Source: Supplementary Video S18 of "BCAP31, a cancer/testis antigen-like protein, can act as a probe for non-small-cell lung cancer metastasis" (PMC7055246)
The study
The authors raise or lower BCAP31, an endoplasmic reticulum membrane protein, in three human lung cancer cell lines (A549, PLA-801D, GLC-82) and compare cell behaviour, including movement, area and optical thickness, with matched controls.

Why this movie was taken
It is one of 23 recordings, one per line and condition. By the supplement's ordered list, S18 is PLO: PLA-801D cells stably transfected with lentivirus to overexpress BCAP31 (its control, PLN', is a separate movie). Unlabelled live cells were imaged by digital holographic microscopy (HoloMonitor M4, 635 nm low-power laser). Single panel, shown as a tilted, perspective 3D view. There is no fluorescent marker; grey level and relief follow the vertical scale, 0 (black) to 12 µm (white), presumably optical thickness. Horizontal scale 0 to 200 µm. The methods state images every 15 min for 96 h; no clock is printed, so the time span of this file is unsure.

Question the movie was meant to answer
How do these cells move, and how do their shape, area and thickness behave over time?

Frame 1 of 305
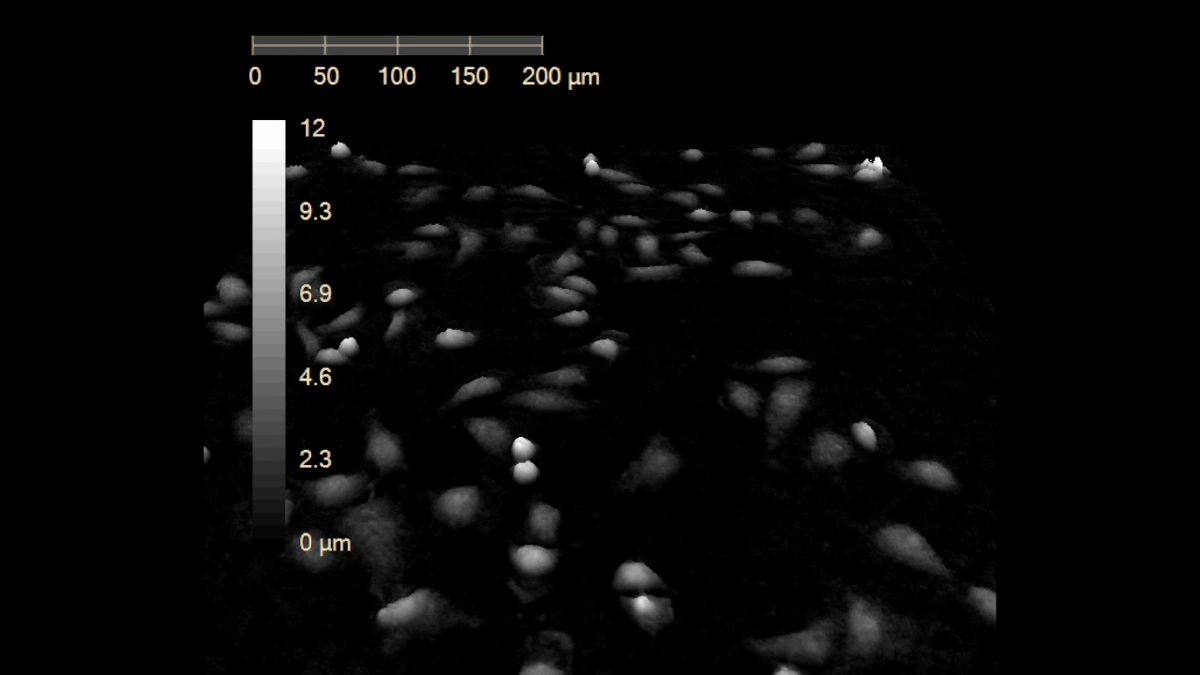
These are human PLA-801D lung cancer cells carrying a lentivirus that makes them overexpress BCAP31, an endoplasmic reticulum membrane protein known from other work to help sort newly made membrane proteins and to be cleaved by caspases during apoptosis. Each cell grips the dish through integrin adhesions and spreads and crawls as actin pushes its edge forward and myosin pulls the rear along. To divide, it loosens those adhesions and rounds up under cortical tension, then flattens again as two daughters. The recording asks how extra BCAP31 affects this cycle of movement, spreading and rounding, though only comparison with the control could assign an effect to it. Relief here reports optical thickness, which depends on both cell height and how densely the cell is packed.

At the start the population is subconfluent, with ample free surface for migration and growth. Most cells are adherent and spread, low and oval or spindle-shaped, some drawn into tapering ends that suggest polarity, although one frame cannot show movement. A minority are compact and much thicker, including two touching spheres that are probably daughters of a recent division. Other thick cells could be mitotic, weakly attached or dying; whether they split, respread or shrink will distinguish these.

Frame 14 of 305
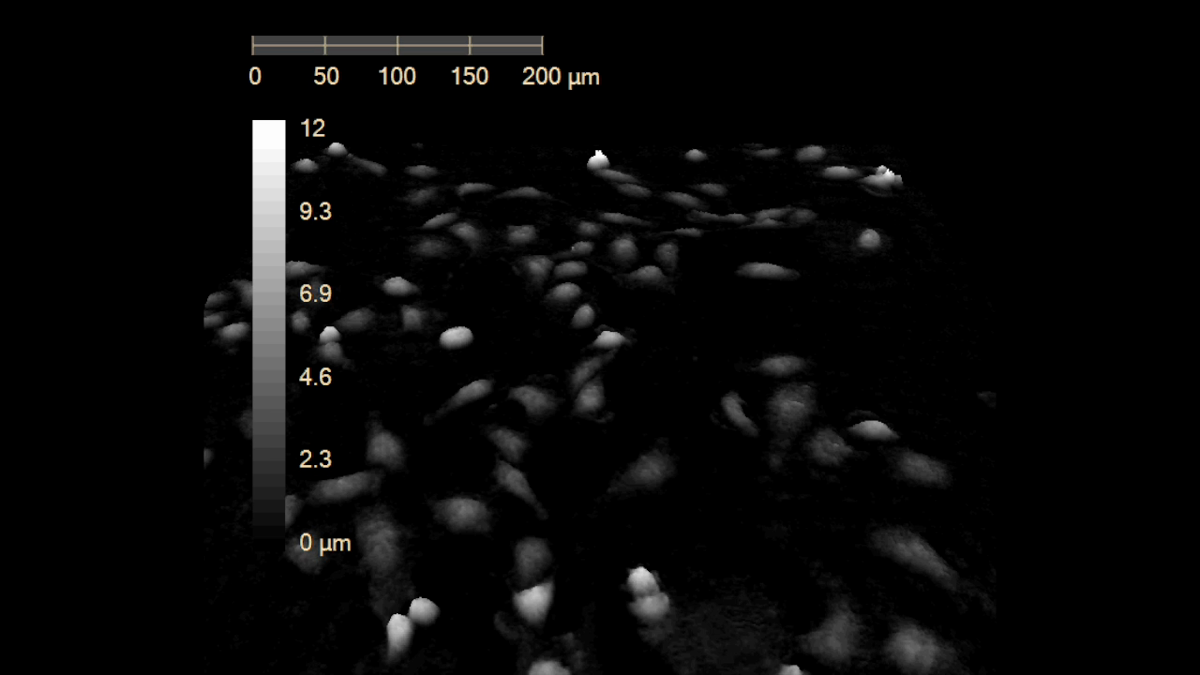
The population is cycling through division, and the cells here go through both halves of it. The two touching spheres lose thickness first, while still compact, and by now two low cells, one tapered into a spindle, lie in their place. This supports the earlier reading of post-mitotic daughters: cortical tension probably relaxes as integrin adhesions re-form and actin pushes the edges out.

The reverse happened in the foreground. A thick cell with a thin spread margin quickly drew in to a compact, thicker body, stayed rounded, then became two adjoining bodies, as expected of mitotic rounding followed by cytokinesis. Another cell farther back has just become rounder and thicker and may be entering mitosis, but has not split.

The thick foreground pair has shifted without spreading, so weak attachment or stress remains possible there. Meanwhile low, elongated neighbours bend, reorient and move only short distances, probably by remodelling protrusions and adhesions.

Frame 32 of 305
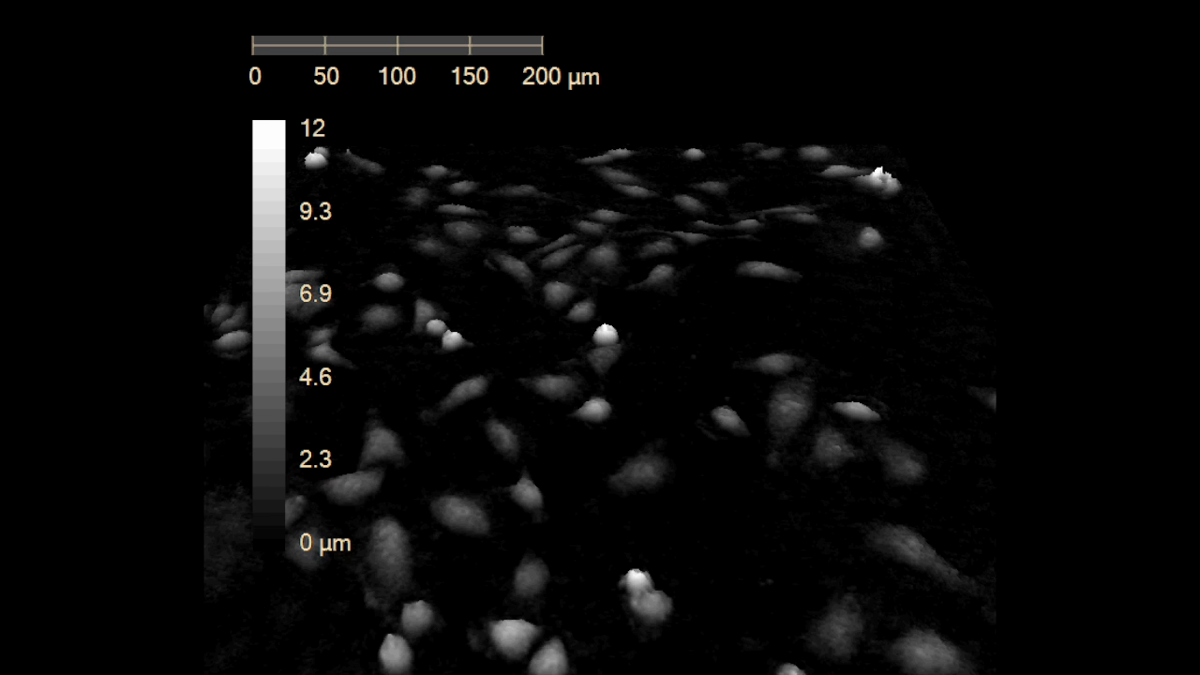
Division continues, and the cell farther back that was suspected of entering mitosis has now confirmed it: it rounded into a thicker sphere, then became two smaller touching bodies, as expected of cytokinesis. The daughters are starting to lose thickness. In the most distant row, two thick bodies that overlapped from the start come to lie side by side, then sink into the low layer. No cleavage was seen there, so they are probably daughters of an earlier division that are now re-adhering as cortical tension eases.

One foreground pair has moved apart, broadened and thinned, which favours respreading daughters. The other remains thick and unequal, so abnormal division, weak attachment or dying is still possible. Near the centre, a low cell has just drawn up into a thick sphere, and its neighbour has become more compact; either could be entering mitosis, but neither has split.

Interphase cells mostly remodel in place. One spindle cell shortened its tail and thickened, probably by myosin-driven contraction, while a thin strand linking two neighbours appeared, then was lost, perhaps a retracted protrusion.

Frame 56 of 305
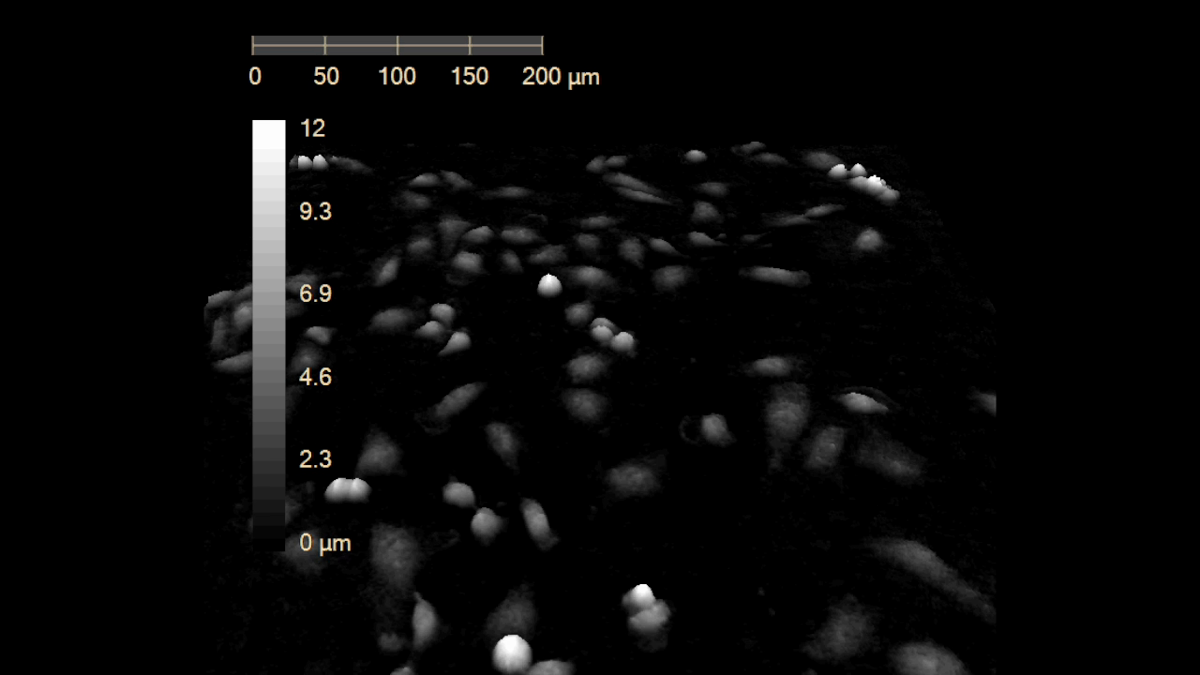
Several cells divide in this interval, each at its own time, as expected of an unsynchronised population. The thick central sphere proves mitotic: it splits into two bodies that stay close and are now losing thickness. Its compact neighbour instead flattens and broadens, so its rounding was probably a passing contraction, and my suggestion that it might be entering mitosis was not borne out.

A low, elongated cell at the left pulls in quickly to a thick sphere, holds that shape, then cleaves, consistent with cortical tension being maintained until a contractile ring divides the cell. A nearby oval cell becomes compact, two-lobed, then two separated daughters. In the most distant row, a flat cell beside a thick cluster likewise becomes two thick bodies. Two more cells, one at the front and one behind the central pair, are newly spherical but unsplit.

The unequal foreground pair is still thick while newer daughters thin, making arrested spreading or damage more likely, although neither body has shrunk or fragmented.

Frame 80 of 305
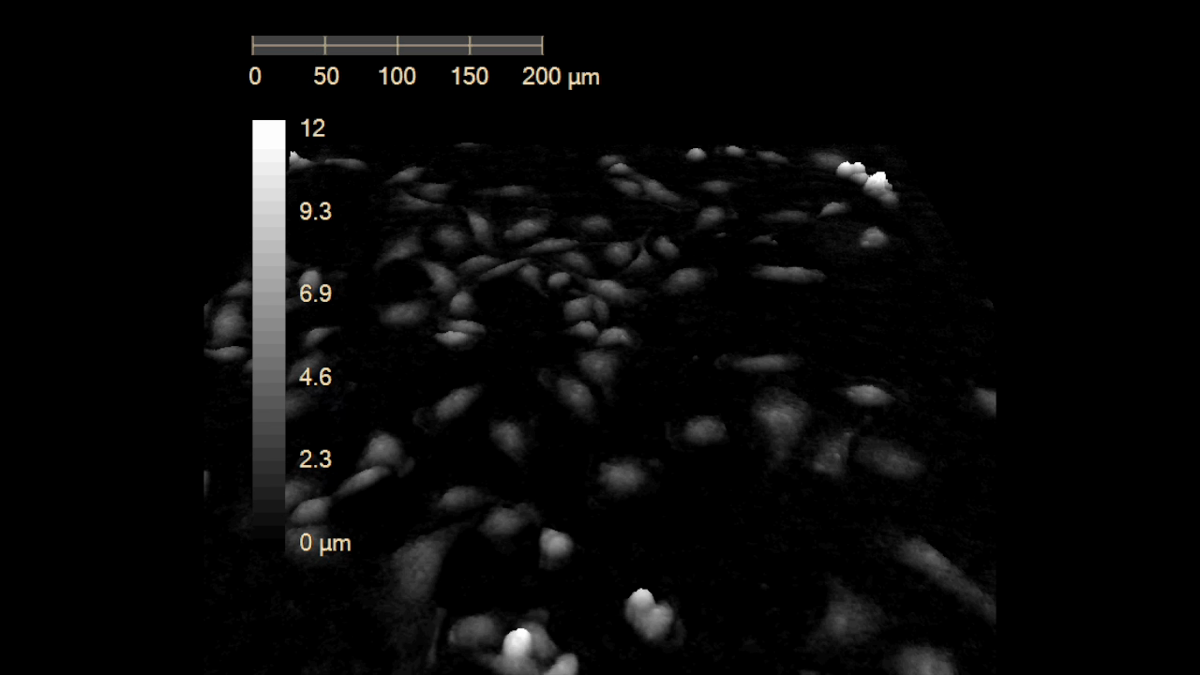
Rounded cells are completing division and returning to the spread state. The sphere behind the central pair divides into two bodies, which quickly thin and merge into the low layer, confirming mitosis. The front sphere also gives way to adjoining bodies, probably daughters, but one stays thick and crowding there obscures its partner.

The left-hand daughters separate, briefly differ in thickness, then become a long spindle and a low oval cell. Their recovery thus includes polarisation, probably with actin-driven protrusion at the ends and renewed adhesion. The separated pair nearby also flattens, while the oval cell beside it shortens and thickens; this could be early mitotic rounding or a passing contraction.

Behind the centre, cells now form a more crowded band, with thin spindles squeezed between neighbours. Division adds cells locally, and short-range crawling probably rearranges them. The unequal foreground pair remains thick without fragmenting, so its failure to respread looks increasingly abnormal, though not proof of death.

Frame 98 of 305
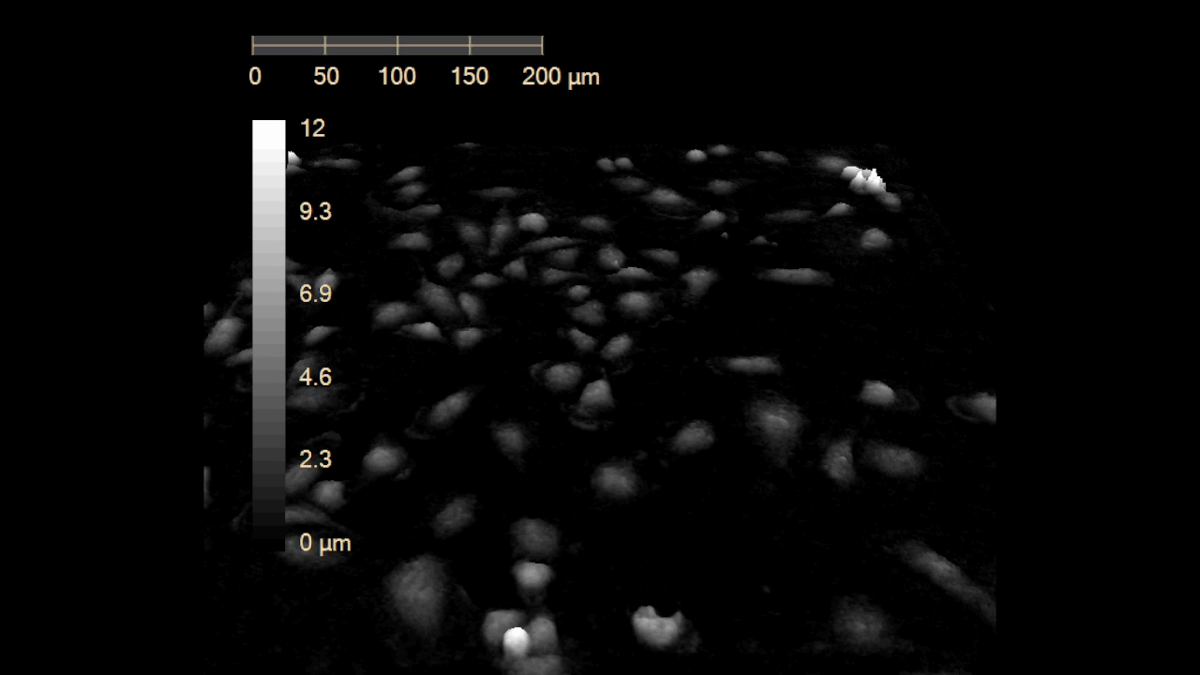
Crawling dominates this interval. Just in front of the crowded band, one of two neighbouring cells puts out a thin, curved sheet, and its body then moves up behind it, becoming thicker and tapered at the rear. That order fits actin-driven protrusion and new adhesion, followed by myosin-driven advance of the body. At the right, a low cell instead gathers into a thicker body beside a thin margin, perhaps retraction or an early turn.

Recently paired cells at the left of the band slide apart and taper, as daughters regaining polarity would. One band cell turns round and thicker, possibly entering mitosis, but has not split. Nearer the front, a compact thick cell shifts forward without dividing.

The unequal foreground pair finally changes: its tall lobe sinks and the two form one broader, notched body. Delayed spreading, or remerging after failed cytokinesis, now competes with damage, so my reading of arrested spreading is weaker. The thick cell in the front cluster still persists.

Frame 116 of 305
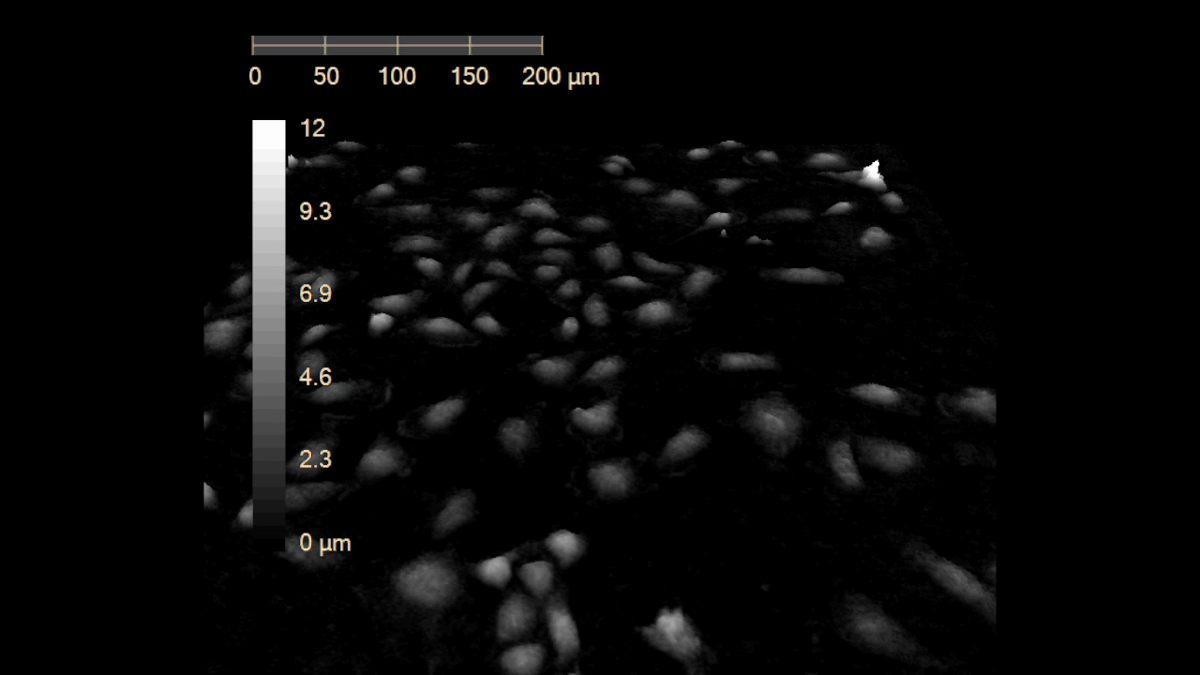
Rounding here reverses without division, so thickness alone remains a poor marker of mitosis. In the front cluster, the persistently thick cell sinks early among its neighbours, favouring delayed respreading over death. The thick cell behind it first broadens, then tightens into a sphere, then turns angular with a thin margin. The cluster still holds the same number of cells, so this was probably a passing contraction rather than mitosis. A flat neighbour sends out thin points, then pulls in to a thick body, either contracting or entering mitosis.

The notched foreground body stays single and becomes ragged and tapered, with a thin margin. That suggests renewed protrusion, though its rough surface keeps damage possible.

The crawling cell loses its rear taper and widens but keeps its curved sheet, as if myosin had retracted the tail without further net advance. At the right, the cell that had gathered up elongates and thins again, so its change was a passing contraction, not mitotic entry. A cell at the band's left edge slides outward and rounds, still unsplit.

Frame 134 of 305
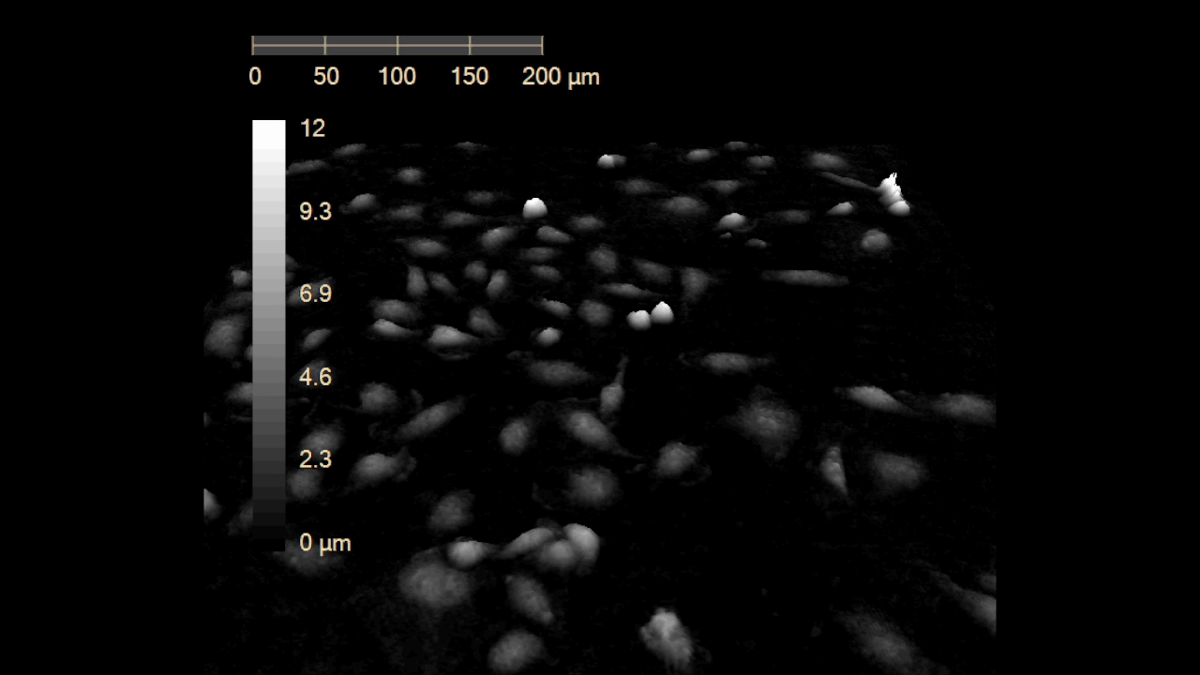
Mitosis and crawling run side by side here, and one division can be followed from start to finish. At the band's right edge, an oval cell rounds quickly into a thick dome, broadens, cleaves into two lobes and separates into touching spheres. The daughters remain tall, so cortical tension probably has not yet relaxed. A cell farther back in the band later becomes a thick sphere and stays unsplit, possibly in mitosis. The rounded cell at the band's left edge instead flattens and lengthens without dividing, consistent with a passing contraction.

The crawling cell draws its curved sheet down to a faint remnant and becomes a spindle with a thin tail, while its neighbour extends a long process toward the band; actin protrusion and adhesion have probably been redistributed in both.

In the front cluster, compact cells elongate and one lower cell moves up to join them, leaving a contacting chain. Cell–cell adhesion may hold it together. The ragged foreground cell stays thick and has not respread, so damage remains possible.

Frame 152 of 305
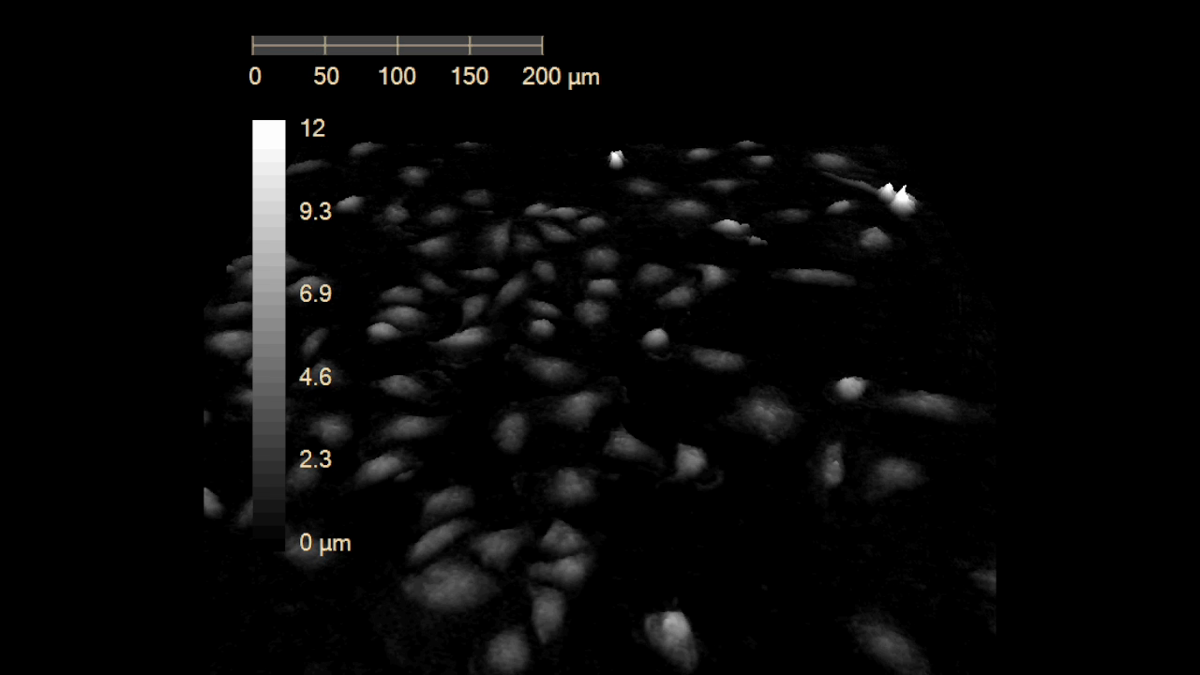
The rounded cells largely complete division and respread. The sphere farther back in the band proves mitotic: it quickly becomes two adjoining bodies, then both sink to low profiles. The daughters at the band's right edge separate and thin, but unequally; one is now low, while its partner keeps a compact dome with a faint margin, so its cortical tension or re-adhesion probably lags.

The chained front cells move apart and flatten into angular or elongated shapes with gaps between them. Their contacts were therefore temporary, which weakens my suggestion that adhesion might hold the chain together.

The cell that had reached toward the band withdraws its long process, presses alongside its neighbour, then appears to slip past it toward the front, a likely reversal of polarity.

A spread cell at the right gathers into a thick dome, unsplit, so either mitotic rounding or contraction is possible. The ragged foreground cell becomes smoother and broader around a thick core, favouring recovery over damage.

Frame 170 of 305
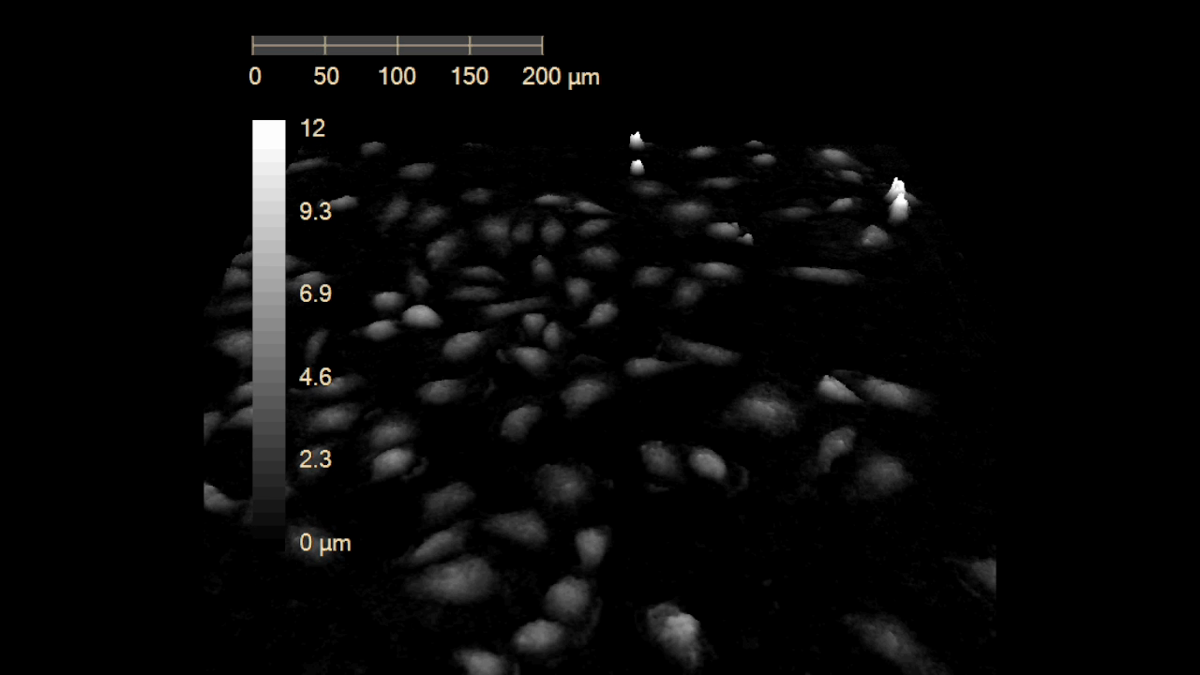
The lagging daughter at the band's right edge now completes its re-adhesion. Its dome first sits as a peak on a thin sheet, then lowers and draws out into a spindle, as expected if actin extends the margin, new adhesions hold it and cortical tension then relaxes. The dome at the right also lowers and tapers beside its elongated neighbour, with no split seen, which favours a passing contraction over mitosis.

In the most distant row, two neighbouring cells that had been low and touching have become small and very thick, one before the other, and now draw apart. No cleavage was seen, so loosening adhesion, detachment or dying explains them better than a new division. A cell at the band's left edge has become compact and thicker, unsplit so far.

The front cells keep dispersing, one rounding into a taller, tapered body. The cell that slipped forward now crawls beside another, thicker cell, and each carries a thin curved margin, probably a lamellipodium. The foreground cell's thick core has roughened again, so my reading of recovery is weaker.

